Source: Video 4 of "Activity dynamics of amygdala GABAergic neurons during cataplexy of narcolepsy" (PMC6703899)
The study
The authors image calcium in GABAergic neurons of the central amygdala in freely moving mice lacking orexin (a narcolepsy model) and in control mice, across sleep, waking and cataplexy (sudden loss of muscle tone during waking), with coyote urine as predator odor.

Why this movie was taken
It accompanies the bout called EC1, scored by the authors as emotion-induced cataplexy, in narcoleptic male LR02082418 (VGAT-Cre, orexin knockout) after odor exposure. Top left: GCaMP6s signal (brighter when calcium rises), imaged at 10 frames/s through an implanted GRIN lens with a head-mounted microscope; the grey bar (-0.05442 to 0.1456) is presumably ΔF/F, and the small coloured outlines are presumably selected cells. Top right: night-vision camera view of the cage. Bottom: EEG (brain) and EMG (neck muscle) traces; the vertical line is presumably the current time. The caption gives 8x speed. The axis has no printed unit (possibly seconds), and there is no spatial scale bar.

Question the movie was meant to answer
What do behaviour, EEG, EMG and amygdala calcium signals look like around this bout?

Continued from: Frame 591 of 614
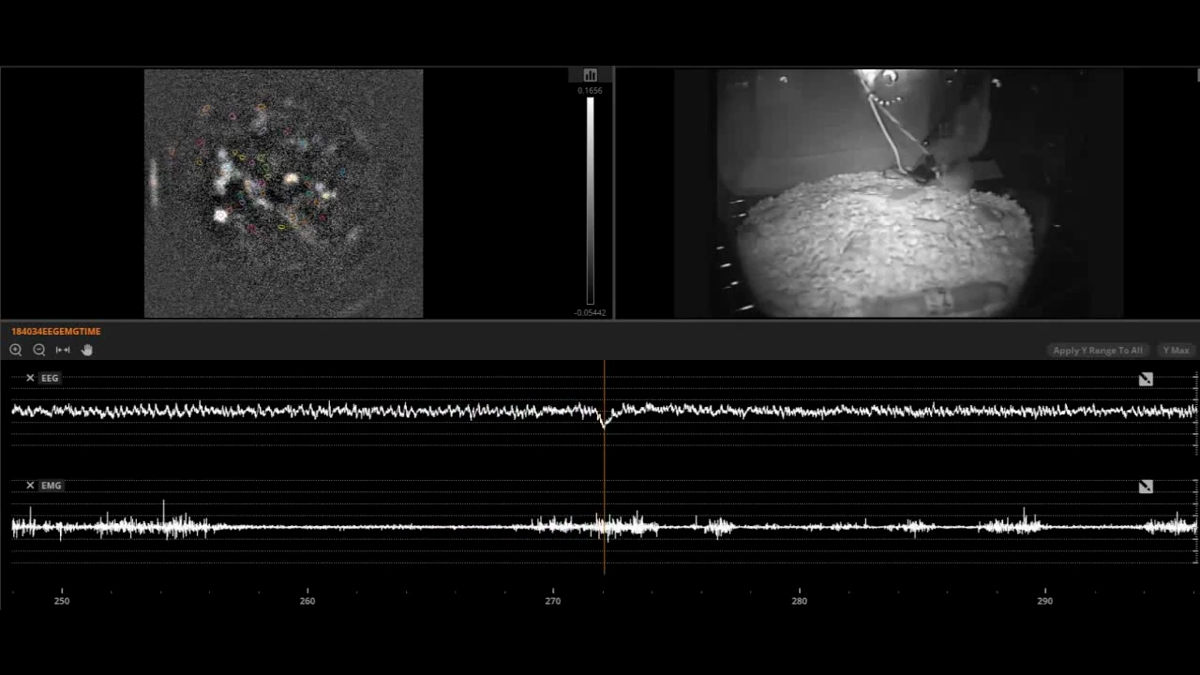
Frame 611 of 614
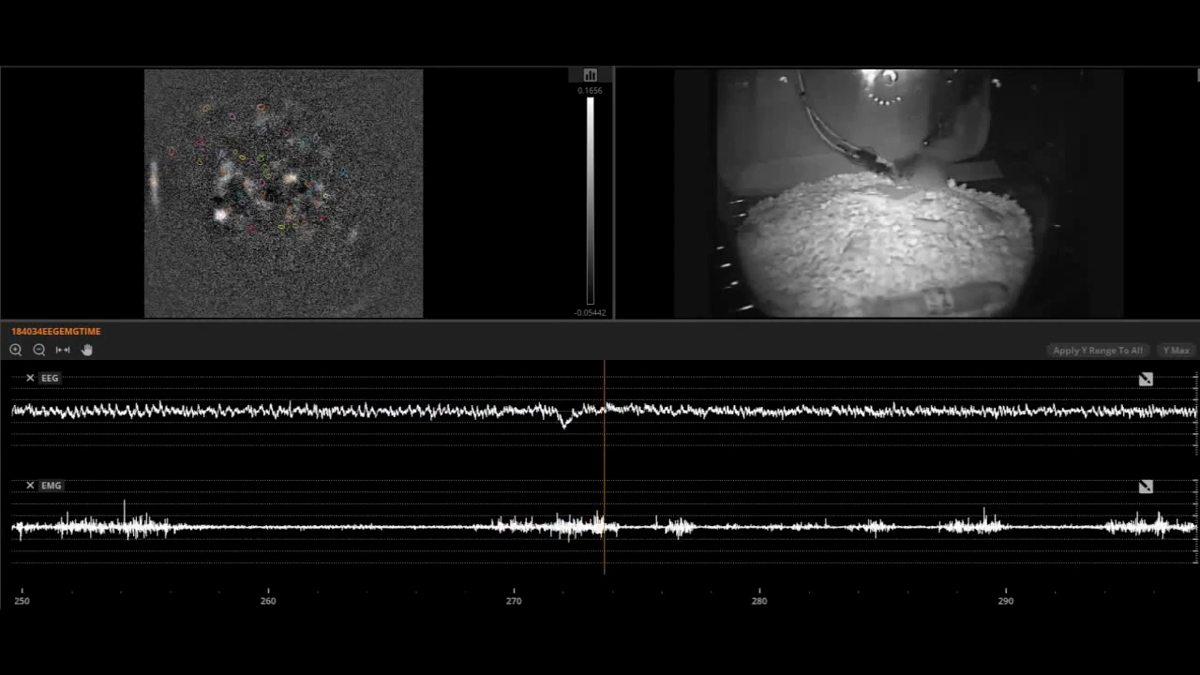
The mouse is moving vigorously for the moment, with neck muscles firing densely from about 272 to 273.6, including a strong burst near 273.2. The cable swings widely and the microscope end changes position at the back of the bedding, consistent with the head turning or the animal shifting. The EEG deflection ends by about 272.8 without a train of slow waves, which supports a movement artefact, and the rhythm that follows is weaker than during waking before the bout.

The amygdala image narrows while muscle drive stays strong. Between successive calcium images near 271.6 and 272.5, the diagonal streak, the elongated upper-cluster signal and the small cell beyond the central neuron weaken together. Images this far apart cannot separate relaxing brain displacement from ordinary calcium clearance, though the streak's shape favours displacement. The lower-edge neuron stays bright, and the central neuron dims clearly but remains visible, so its firing has probably fallen.

Across the bout, selected neurons are active before, during and after atonia. Amygdala activity therefore accompanies these transitions without mapping simply onto muscle tone, and this single recording cannot establish a trigger.

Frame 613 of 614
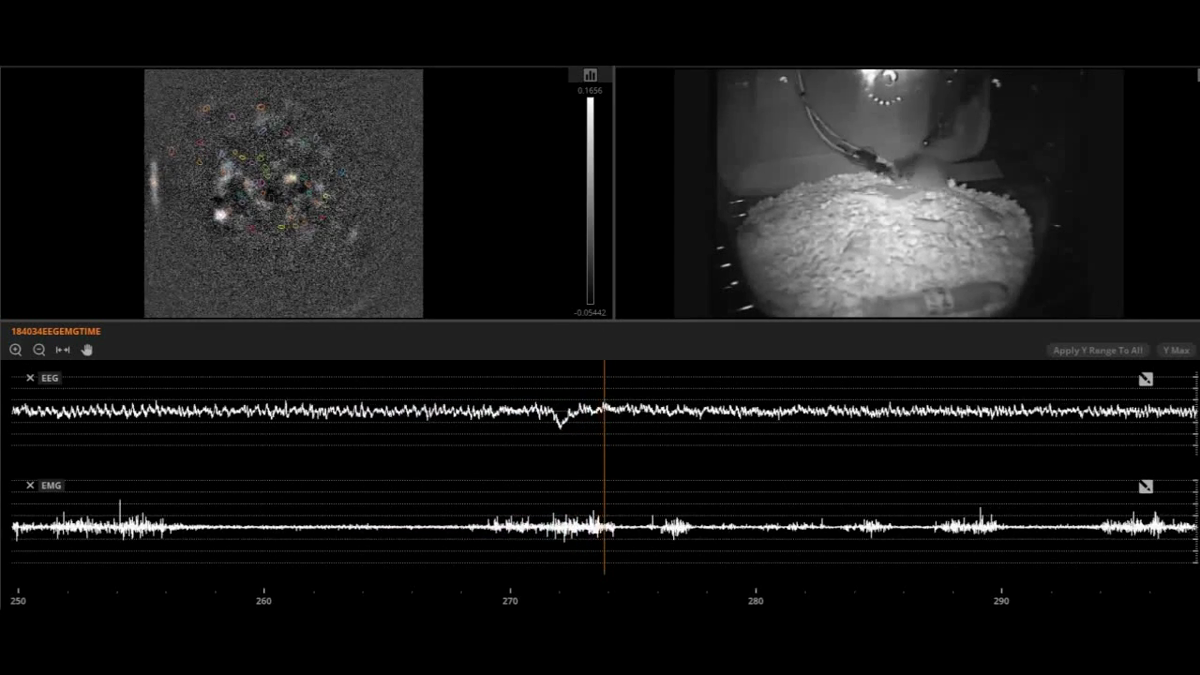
The mouse remains awake with its neck muscles active, and nothing new happens in the roughly 0.2 axis units to the end of the movie. EMG is still above baseline near 273.8 and the head-mounted cable stays nearly in place. The calcium image is not refreshed in this short interval, so the unchanged central and lower-edge neurons say nothing new about their firing.

The trace ahead adds a caution about the recovery. Tone falls again near 274.3 and then returns in separate bursts, around 276, 284, 287–289 and after 294. The EEG shows no obvious slow waves, but its regular rhythm is weaker and less even than before or during the bout. The mouse is probably alternating brief movements with stillness, although a partial return of atonia cannot be excluded without seeing its behaviour. Low neck EMG alone therefore does not identify cataplexy, and the strong movement just before was a passing event, not a lasting return of tone.

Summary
The central amygdala's GABA neurons can inhibit brainstem regions that support muscle tone. In other work, losing orexin lets REM-like paralysis intrude into waking. From axis time 230 to 254, the mouse was awake with mostly active neck muscles, apart from a lull at about 249–251. A few neurons carried most of the visible calcium signal, with the central one at the top of the display range throughout. The cataplexy label appeared at about 254.0, but EMG faded only from about 255 and was flat by about 257.5; an upper-edge neuron brightened and the cable tilted near 255.8. Atonia lasted until about 268, with a slower displayed EEG rhythm and no large slow waves. Calcium fell until about 262.8 and rose again in several cells from about 263.6 to 264.5, around a very small head shift. It then declined before tone returned. After recovery, the lower-edge and central neurons brightened, the EEG rhythm weakened, and muscle bursts grew until about 273.5. Motoneuron inhibition and its lifting are inferred from EMG, not imaged. The axis unit is unconfirmed, so these times may not be seconds.

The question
Partly answered. The physiology is clear: neck EMG falls from dense bursts to near silence (frames 373–403), stays low (437–535) and returns (549–571). The EEG stays low in amplitude, but its displayed rhythm shifts from about 3.3–3.7 to 2.6–2.8 cycles per axis unit in atonia and weakens after recovery; without the unit and sampling rate it cannot be named theta. Amygdala activity is sparse and changes by cell: no broad surge precedes atonia, one cell brightens as tone falls (403), most dim (437–487), several reactivate during paralysis (487–513), and others brighten after recovery (571). Behaviour is the weakest part, because bedding hides the body and the cable stands in for head movement. Brain displacement affects some signals, and a new calcium image is shown only about every 0.8 axis units, which limits their order. The movie cannot show that odor or emotion caused the bout, or that these neurons triggered it.

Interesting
1. Several neurons reactivate within paralysis (about 263.6–264.5), near a tiny EMG ripple and a small, abrupt microscope shift at about 264.2. This could be a brief partial arousal or twitch, atonia support or preparation for recovery. I am fairly sure some firing is real, since the lower-edge cell brightens before the shift and compact signals outlast it, but not of its breadth. Motion-corrected traces across many bouts, then closed-loop inhibition during atonia, would test its role.

2. The central neuron stays bright through strong EMG, a lull and atonia onset, but is dim near 262.8. It may encode a sustained state, such as vigilance or odor salience, more than muscle drive. Confidence is moderate, because clipping hides any variation while it is bright. Comparing its raw trace with EMG, odor and clean-cage sessions, and control mice would help.

3. Low EMG also occurs outside the label. At about 222–229 it comes with a slowed EEG rhythm like that in the bout; between bursts after 274 the rhythm is weak. These could be quiet immobility, freezing or partial atonia. A common definition of mouse cataplexy requires at least 10 s of neck atonia, immobility, theta-dominated EEG and no sleep in the preceding 40 s [PMC7969886], which this movie cannot fully check without its time unit. Confidence in the low tone is high, in its meaning low. Close-up video, posture tracking and blinded scoring could separate these states, and amygdala ensembles could then be compared.

